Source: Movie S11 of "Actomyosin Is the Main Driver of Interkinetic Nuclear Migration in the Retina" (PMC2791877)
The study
The authors film nuclei in the retinal neuroepithelium of living zebrafish embryos, where nuclei of the elongated progenitor cells occupy different positions between the apical and basal surfaces. They disturb parts of the cytoskeleton and measure nuclear movement.

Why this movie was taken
It is the test with microtubules removed. The embryo is in Colcemide, a drug that depolymerises microtubules, added at the beginning and not washed out (20 µM in the text; the caption prints 20 mM). Nuclei are labelled with H2B-RFP, shown in grey; one nucleus is pseudocoloured yellow and one red so they can be followed. Single panel, confocal time-lapse, one frame every 2 min. The red clock runs from about 3 h 36 min to 5 h 58 min, about 2 h 22 min (the caption says 3 h 28 min). The caption gives 32 hpf for the beginning. There is no scale bar, and the apical and basal sides are not marked.

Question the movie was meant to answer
How do nuclei behave in this epithelium, in position, shape and division, when microtubules are depolymerised?

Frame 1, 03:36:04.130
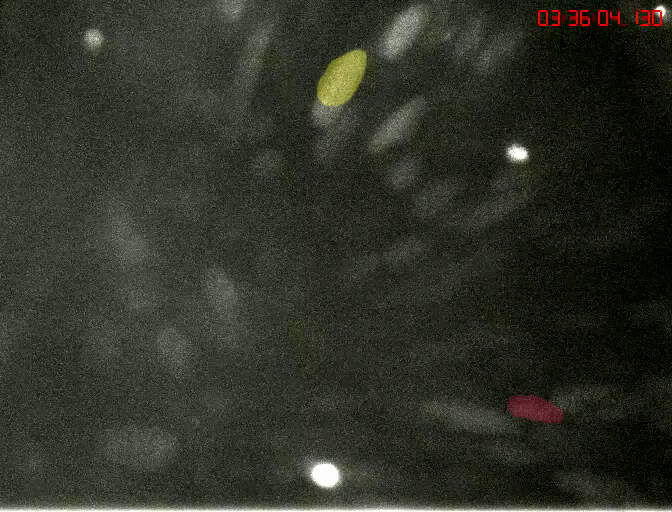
The retinal neuroepithelium is a pseudostratified sheet in which each slender progenitor spans from apical to basal surface, with its nucleus held somewhere along that length. In this tissue nuclei normally wander between the two surfaces during the cell cycle and reach the apical side to divide, where the centrosomes sit. Microtubules could carry nuclei through dynein and kinesin, and they also build the spindle; actomyosin contractility is the main alternative motor. Colcemide separates these roles: if microtubules drive migration, nuclei should stall; if they restrain or shape nuclei, position or form should change; and without a spindle, cells entering mitosis should be unable to segregate chromosomes.

At this moment most H2B-RFP nuclei, including both tracked ones, are still elongated and smooth-edged, as expected of interphase nuclei squeezed into narrow cells. Their long axes fan out around the tissue, probably following the apicobasal axes of a curved retina, with the basal side perhaps toward the centre of the fan. Neither tracked nucleus shows condensed chromosomes. A few compact, intensely bright bodies could be condensed mitotic or dying chromatin; one frame cannot decide. Nor can it show movement, or how completely the drug has removed microtubules.

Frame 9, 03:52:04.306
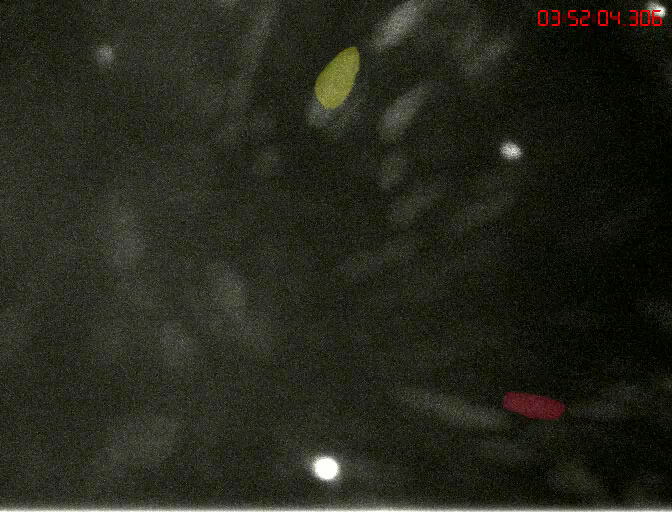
Progenitor nuclei remain mobile and deformable in Colcemide, but over these 16 minutes they move only modestly. The yellow and red nuclei stay near their starting positions; their small changes in position and outline are no larger than the fluctuation from one frame to the next, so neither shows a sustained run. The long nucleus beside the red one is clearer: its tapered end creeps gradually toward the centre of the fan, the suspected basal side, while its other end stays near the red nucleus. It is therefore being stretched as much as moved. A nucleus near the yellow one also goes from spindle-shaped to blunt at its inner end.

Such deformation probably reflects cortical actomyosin squeezing or pushing by crowded neighbours, though residual microtubules or a tilt out of the optical section remain possible. The brightest bodies stay compact without separating into daughters, which fits mitotic arrest or pyknotic death; 16 minutes is too short to distinguish them.

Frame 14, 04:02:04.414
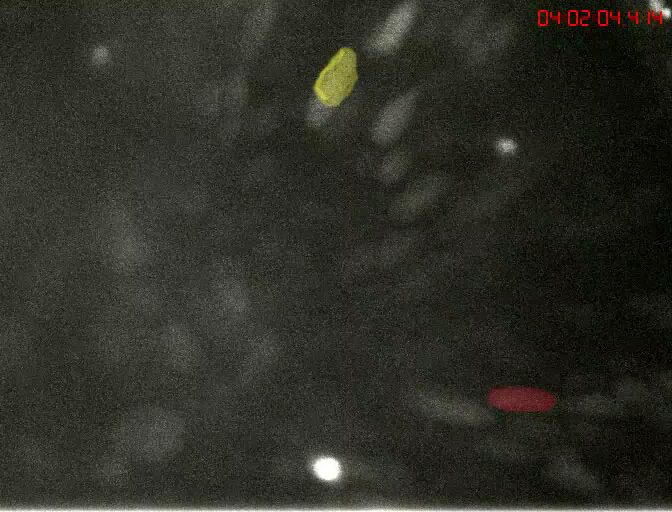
Without microtubule-based transport, or with little of it left, the nuclei still shift and change shape, but they make no long directed runs. The red nucleus creeps gradually toward the centre of the fan, the suspected basal side. Its inner end advances more than its outer end, leaving it slightly longer, but several other nuclei drift the same way, so part of this is tissue movement. The yellow nucleus stays in place, and its changing outline is within the scatter of the tracing.

The long nucleus beside the red one shortens as its tapered inner tip recedes or leaves focus and its outer end moves inward with the red nucleus. The stretching I described earlier was therefore not sustained. The red nucleus may be pushing it, or local actomyosin may be squeezing both; neither is shown directly.

The compact chromatin bodies still do not divide. This remains compatible with mitotic arrest or pyknosis, and neither tracked nucleus has condensed or rounded for mitosis.

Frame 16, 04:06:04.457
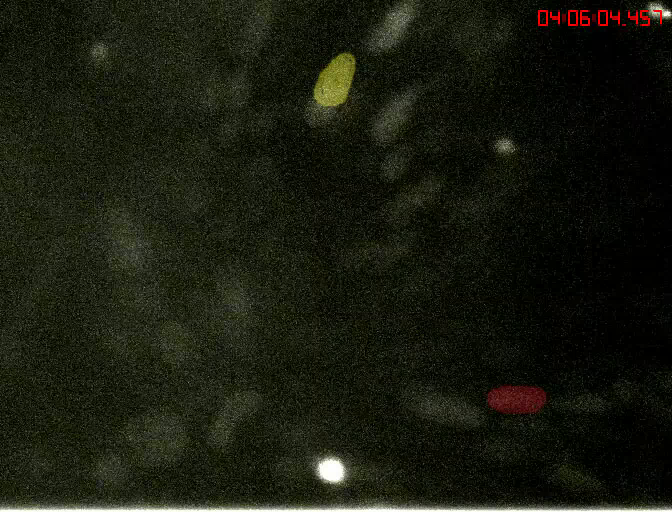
The most mobile nucleus is a faint, curved one near the centre of the fan. It travels about one nuclear length in 4 minutes, with similar steps in both intervals, and bends as it goes. Neighbouring broad, blurred nuclei barely shift, so tissue drift cannot account for this. Its position, shape and speed suggest a motile cell outside the neuroepithelium, perhaps a macrophage or mesenchymal cell near the lens, crawling by actin-based motility; its identity is a guess, and it is poor evidence about progenitor nuclear migration.

The progenitor nuclei remain slow. The red nucleus mainly draws in its outer end while its inner end hardly advances, becoming shorter and slightly plumper, so the lengthening I noted before did not last. That alternation would fit a nucleus squeezed along its cell by actomyosin or by neighbours, though hand tracing adds uncertainty. The yellow nucleus holds position. The compact bright bodies still show no separating chromatin; the overall darkening affects the whole field and does not indicate histone loss.

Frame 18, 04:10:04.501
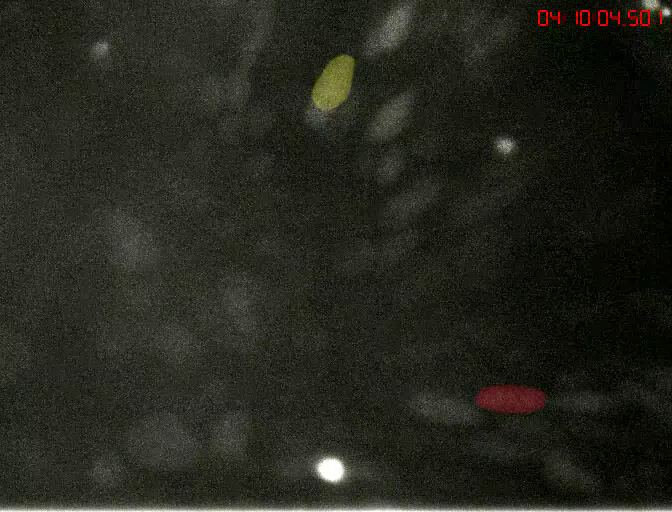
Progenitor nuclei still deform and creep with microtubules disrupted, but again make no long run. The red nucleus extends its inner end, mostly in the last two minutes, while its outer end stays nearly fixed, reversing the shortening of the previous interval. The outer end of the long nucleus just ahead retreats slightly as the red tip arrives and that nucleus becomes a little shorter, which fits contact pushing in a crowded column. Local actomyosin squeezing could drive this, though neither actin nor force is visible, and the outlines are hand-traced. The yellow nucleus shifts slightly inward along with the nucleus above it, so this looks like shared drift.

The curved nucleus I called motile pauses for two minutes, then moves on by roughly a third of its former length while the broad nucleus beside it stays put. It shortens from a long curve to a compact oval as it goes. Stop-and-go travel with such a large change of shape fits a crawling cell, though part of the rounding may be tilt.

The compact bodies within the field stay single, and neither tracked nucleus shows signs of entering mitosis.

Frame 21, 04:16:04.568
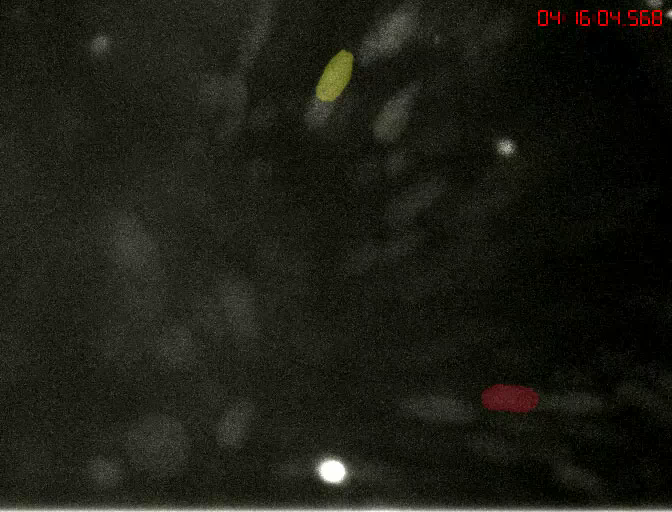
Progenitor nuclei are still being reshaped with microtubules disrupted, each on its own. The nucleus next to the yellow one draws its outer end into a slightly thinner tail over these six minutes, but it was already broad inside and tapered outside, so this is a small adjustment of its teardrop form. It would fit local narrowing of the cell at the outer end, probably by cortical actomyosin or crowded neighbours, but a slight tilt in the section could contribute.

The red nucleus shortens from both ends without net travel, while the long nucleus ahead of it slides slightly inward, so a gap opens between them. This weakens my contact-pushing idea, since the leading nucleus advances while the red tip withdraws. The yellow nucleus jumps outward, then slips partly back, leaving little net displacement.

The motile nucleus near the broad one is now an oval that shuttles back and forth by roughly half its length every two minutes, faster than any progenitor nucleus nearby, as a crawling or probing cell would.

The compact bright bodies have now stayed single for 40 minutes, longer than a retinal mitosis usually takes, which fits arrest without a spindle or pyknosis; neither tracked nucleus shows mitotic condensation.

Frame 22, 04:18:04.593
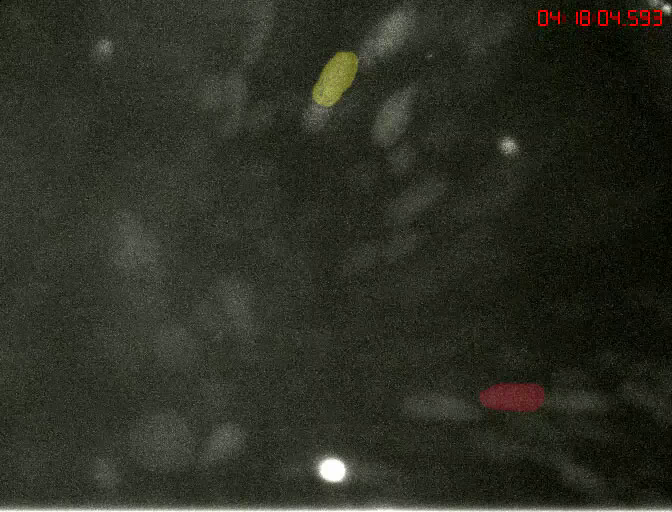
Most progenitor nuclei only wobble in place during these two minutes, so short shape fluctuations persist in Colcemide without adding up to migration. The red nucleus lengthens again, mainly at its outer end. The long nucleus ahead of it stays where it was, so the gap between them narrows only slightly, by the small advance of the red tip. The nucleus next to the yellow one loses some of its drawn-out tail and looks broader; its tail is therefore transient, or partly a change of tilt. The yellow outline enlarges slightly and its inner end extends a little, within tracing scatter.

The clearest displacement is again that of the motile oval nucleus on the inner side of the fan, which steps back by a little under half its length and reorients while the broad nucleus beside it stays put. Its shuttling has now continued for about ten minutes without carrying it far. It is probably a cell outside the neuroepithelium, so its activity says little about progenitor migration.

The compact chromatin bodies remain single, and neither tracked nucleus condenses. The brighter background is field-wide, not histone gain.

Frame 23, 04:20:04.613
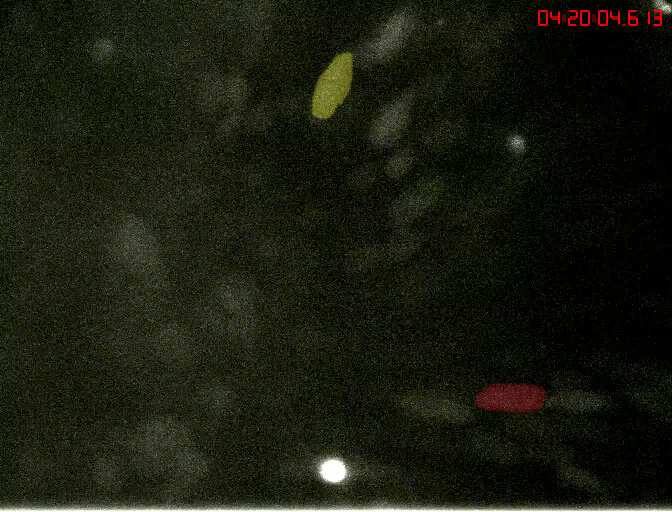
Progenitor nuclei keep changing shape in Colcemide without travelling. The yellow nucleus is drawn longer and narrower, its inner end extending while its outer end stays nearly fixed. That could be squeezing by cortical actomyosin or neighbours, but the new tip covers a patch of chromatin that lay just beyond the previous outline. The patch may have been an untraced part of the same nucleus or a second one beneath it, so I would not call this a basal step. The red nucleus lengthens slightly at both ends, again with no net movement.

The motile oval nucleus on the inner side of the fan moves on again, by nearly its own length, and now lies dim against the edge of the broad nucleus, which has not moved. A step this large in two minutes, in a dish where progenitor nuclei barely shift, suggests a cell crawling on actin that does not need microtubules to move, although its identity remains a guess.

The compact body on the outer side of the fan shifts slightly outward but stays single, still compatible with arrested or dying chromatin. Neither tracked nucleus shows mitotic condensation. The general dimming is field-wide, not histone loss.

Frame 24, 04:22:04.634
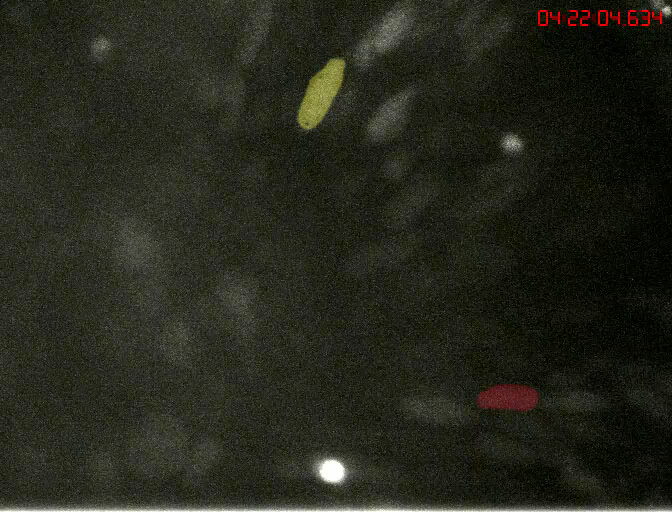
The yellow nucleus appears to shift toward the inner side of the fan, the suspected basal side, but this is not secure evidence of a step by a progenitor nucleus in Colcemide. The inner end of its outline lies about a fifth of a length farther in, yet the outline now takes in the whole place where the separate patch of chromatin had lain, and no patch is left outside it. The apparent advance is therefore probably two overlapping bodies traced as one. The outer end, which the patch cannot affect, also moves inward, by about a seventh of a length. The teardrop neighbour does not follow and the compact body on the outer side moves inward only slightly, so a small slip of the yellow nucleus itself remains possible, from actomyosin squeezing, crowding or tracing scatter.

The teardrop neighbour keeps a thin outer tail. The red nucleus shortens, mainly from its outer end, undoing its recent extension. The compact bodies remain single, and neither tracked nucleus shows mitotic condensation.

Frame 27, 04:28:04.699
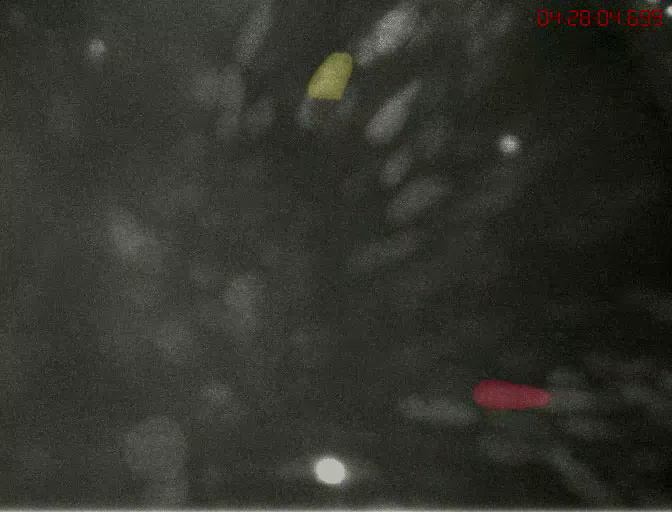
The yellow nucleus ends this interval short and plump near its outer position, so Colcemide-treated progenitor nuclei again change form without migrating. Its inner end retracts, mostly in the first two minutes, while its outer end moves slightly outward, leaving it roughly two-thirds of its former length. A faint patch of chromatin reappears where its inner tip had been, with another beside it, so the earlier lengthening came largely from tracing a second nucleus, or a dim part of this one, along with it.

The teardrop neighbour keeps its broad inner part and shows a longer outer tail, so its narrowing persists, as cortical squeezing or crowding would produce, though the brighter image helps reveal it. The red nucleus first thickens, then extends a tapered outer end, perhaps including part of the adjoining nucleus; its inner end barely moves.

The motile oval is no longer beside the broad nucleus, and a similar one emerges on another side of it; this may be the same cell slipping past.

The compact bodies remain single after 52 minutes, and neither tracked nucleus condenses.

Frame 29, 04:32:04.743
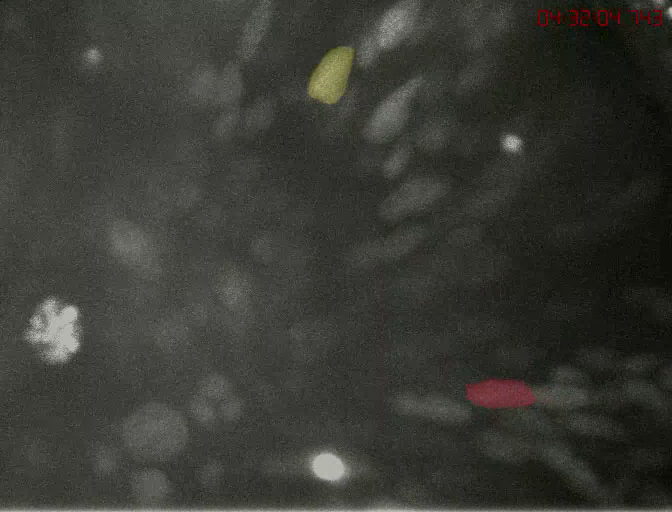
A cell with strongly condensed, ragged chromatin has come into view well inside the fan. Its clumps and projecting arms look like chromosomes scattered without a metaphase plate, as expected of a cell held in prometaphase without a spindle. It was absent two minutes earlier, too short for a whole prophase, and the broad round nucleus nearby has sharpened, so it probably entered focus already condensed. Its size and position among large, round nuclei suggest lens or overlying skin rather than retina, so I would not call it a misplaced progenitor mitosis. A three-lobed nucleus or cluster nearby also becomes clearer; a micronucleated cell, a leukocyte or separate nuclei are all possible.

Beside this figure, the smooth, small compact bodies look more like pyknotic chromatin than arrested mitosis.

The tracked progenitors still make no run. The red nucleus loses its outer taper, exposing the adjoining nucleus, so that taper was probably partly tracing; it then edges inward with the nucleus ahead. The yellow one lengthens slightly, and neither condenses.

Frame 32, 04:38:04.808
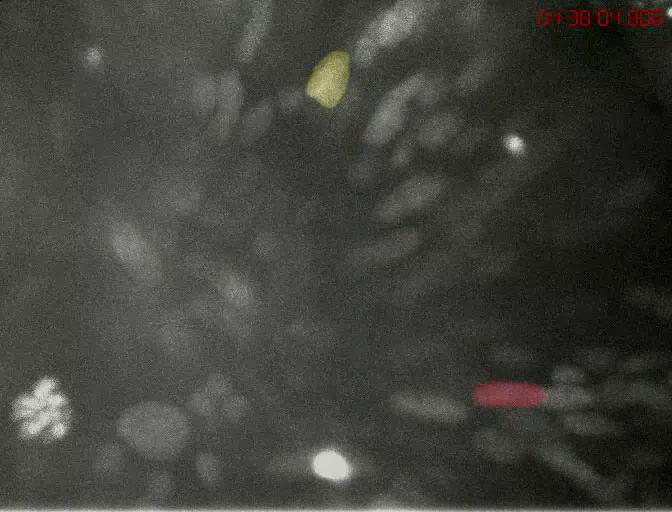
The condensed cell stays blocked in mitosis while its whole chromosome set travels. Over six minutes the mass moves a little more than its own diameter, covering more ground in each successive interval, while the broad round nucleus beside it barely shifts, so tissue drift is not the cause. The clumped arms rearrange and turn but never align into a plate or separate, as expected when Colcemide prevents a spindle from forming. Without a spindle to anchor them, the chromosomes may be swept through a large cell by cortical actomyosin flow. The whole cell could instead be moving, because its boundary is unlabelled. It probably lies outside the retina, so this says little about progenitor migration.

The tracked progenitors make no comparable journey. The red nucleus slips slightly outward as the nucleus ahead edges inward, reopening their gap and again arguing against steady pushing. The yellow nucleus narrows briefly, then recovers with little net shift. Neither condenses, and the smooth compact bodies remain single.

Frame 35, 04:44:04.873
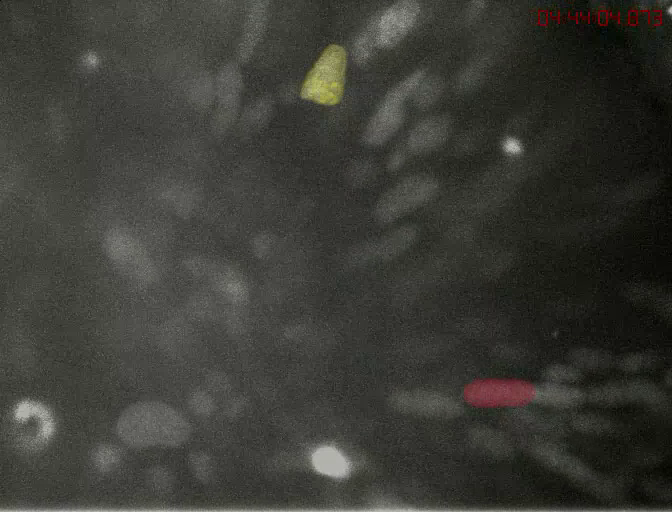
The condensed cell rearranges its chromatin from scattered clumps into a hollow ring and then a crescent, without dividing; whether it is still arrested in mitosis is now unclear. Its separate clumps blur together within two minutes while its signal drops by about 40% and the rest of the field hardly changes, so part of the mass has probably left the optical section. The profile then becomes smaller and hollow, and by the end the chromatin forms a smooth crescent, brightest at one tip, around a dim centre. A rosette of condensed chromosomes cut at another level would look like this. In other cells, chromatin pressed into a ring or cap is also typical of early apoptosis, which prolonged spindle failure can trigger, and mitotic slippage into a re-forming nucleus is a third possibility. No anaphase or pair of daughters appears. The mass shifts only slightly, so its earlier travel was not sustained.

The red progenitor nucleus creeps inward by roughly an eighth of its length, keeping its form and nearly closing the gap ahead. Its outer neighbour moves similarly, so this looks like local shared drift. The yellow nucleus narrows at its outer end; granules at its inner end appear in a single frame, too little evidence for mitotic condensation. The smooth compact bodies remain single.

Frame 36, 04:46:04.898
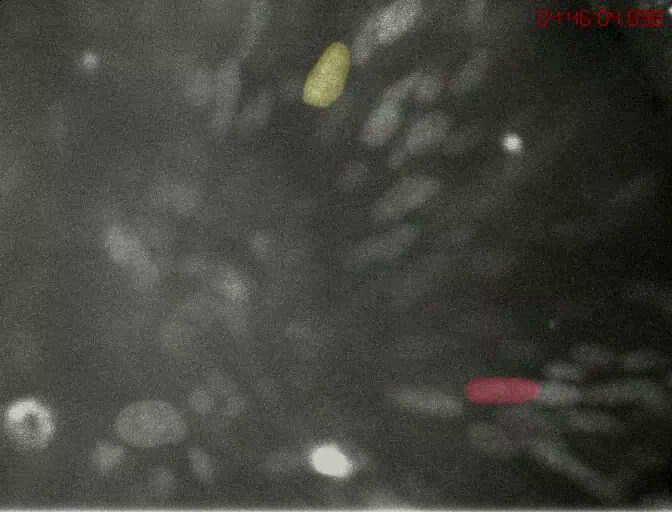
The condensed cell's chromatin now forms a nearly complete ring around a dim centre, still thickest in a cap on one side, two minutes after it was an open crescent. The ring is about a quarter larger in area than the crescent and has not broken into fragments, so steady compaction of dying chromatin does not explain the change. A ring of condensed chromosomes turning or shifting in the optical section fits better; early apoptosis with chromatin against the nuclear envelope, and mitotic slippage into a re-forming nucleus, both stay open. Field-wide brightening and a small tilt could also have revealed a side that was already there. No second chromatin mass appears, so there is still no division.

The yellow progenitor nucleus is again a smooth oval, and the granules at its inner end are gone, so they were not the start of mitotic condensation. The red nucleus slips very slightly outward, within its usual wobble, and the compact bodies remain single.

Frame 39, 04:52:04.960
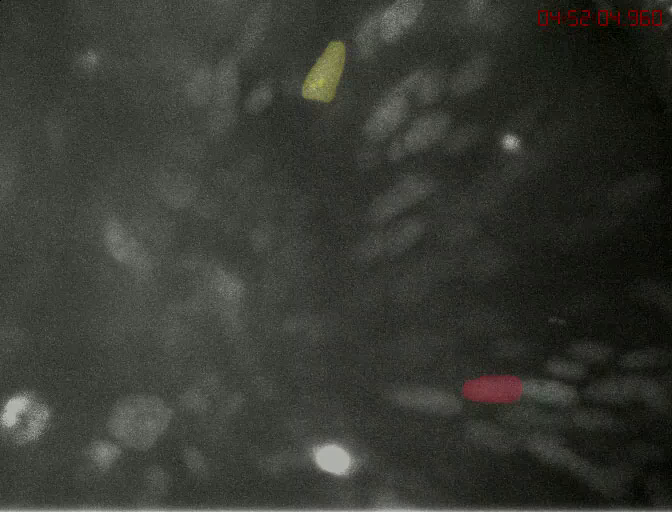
The condensed cell's chromatin keeps reorganising without dividing or breaking up. Its near-complete ring opens into two bright arcs within two minutes, closes again, then becomes a dense cap on one side with a fainter, grainy remainder. Dying chromatin would be expected to keep compacting or fragment; this back-and-forth at roughly constant size better fits a ring of condensed chromosomes turning in a cell still arrested without a spindle, though early apoptosis is not excluded. The broad nucleus beside it becomes rounder, perhaps by deforming or by tilting in the section.

The red progenitor nucleus wobbles, then loses about a fifth of its length in the last two minutes, all from its outer end. More of the adjoining nucleus is exposed there, so part may be tracing. The yellow nucleus tapers at its outer end; bright granules return at its inner end in one frame, still too little for mitotic condensation. Neither makes a run.

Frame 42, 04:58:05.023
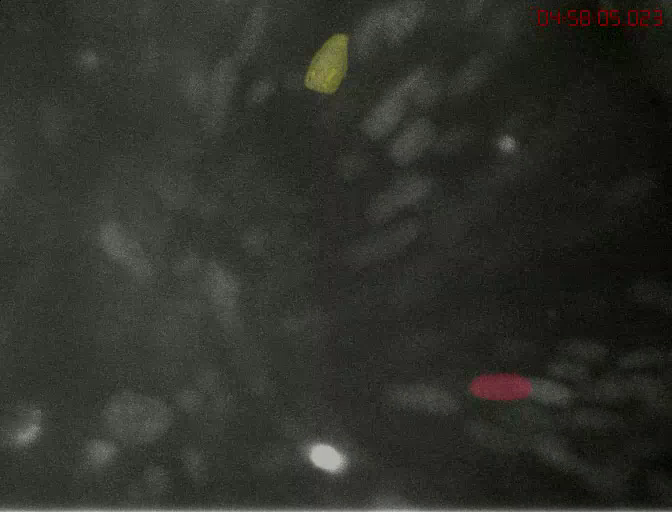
The condensed cell still fails to divide, and its chromatin swings between a closed ring and a crescent. The ring closes within two minutes, the mass then slips partly beyond the field edge, and it returns as a smaller, dimmer crescent, with the densest part now on the opposite side. This fits an arrested chromosome mass turning and drifting without a spindle to hold it. However, the roughly constant size I used against apoptosis no longer holds; chromatin collapse, cropping or a focus shift could each explain the loss. The broad nucleus beside it widens into an oval, again perhaps by deforming.

Both tracked progenitor nuclei edge outward by roughly an eighth of their length, the red one early and the yellow one mainly in the last two minutes. The nucleus ahead of the red one moves slightly inward, so whole-tissue drift does not explain the red shift. The red outline also covers more of its outer neighbour, so tracing may contribute; neither shift amounts to a run. Granules reappear in the yellow nucleus without mitotic rounding, and the smooth compact bodies remain single.

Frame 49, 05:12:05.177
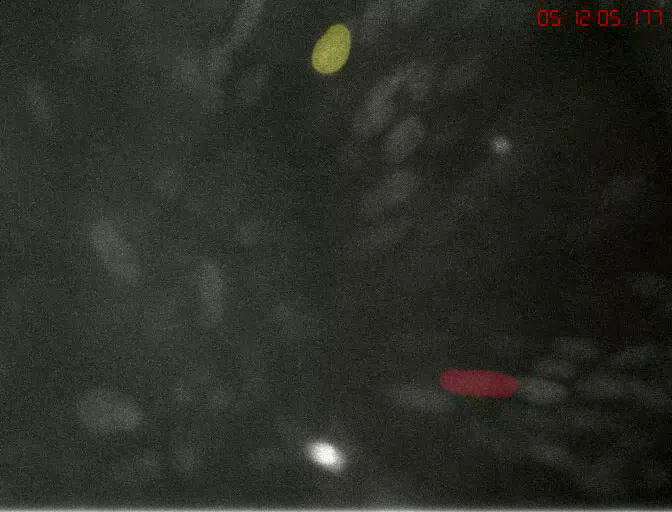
Both tracked progenitor nuclei now make short, sustained shifts in opposite directions, so slow directed movement remains possible in Colcemide. The red nucleus first lengthens, then from about 05:04 both ends advance inward, fastest in the last four minutes. It ends roughly a third of its length farther toward the suspected basal side; local drift, judged from its outer neighbour, explains about a third of that. Its tip slides alongside the nearly stationary nucleus ahead, again arguing against simple pushing. The yellow nucleus draws in its inner end, becomes nearly round by 05:08, then advances its outer end, finishing shorter and farther outward. Actomyosin squeezing behind each nucleus could do this without microtubules, though crowding and tracing errors remain alternatives. The yellow nucleus shows no condensation, so its rounding is not evidence of mitosis.

The condensed cell is last seen at 05:04 as a dim, undivided ring and is gone two minutes later. A small bright nucleus near it fades over the same frames, so refocusing or drift probably removed both, leaving the cell's fate unresolved.

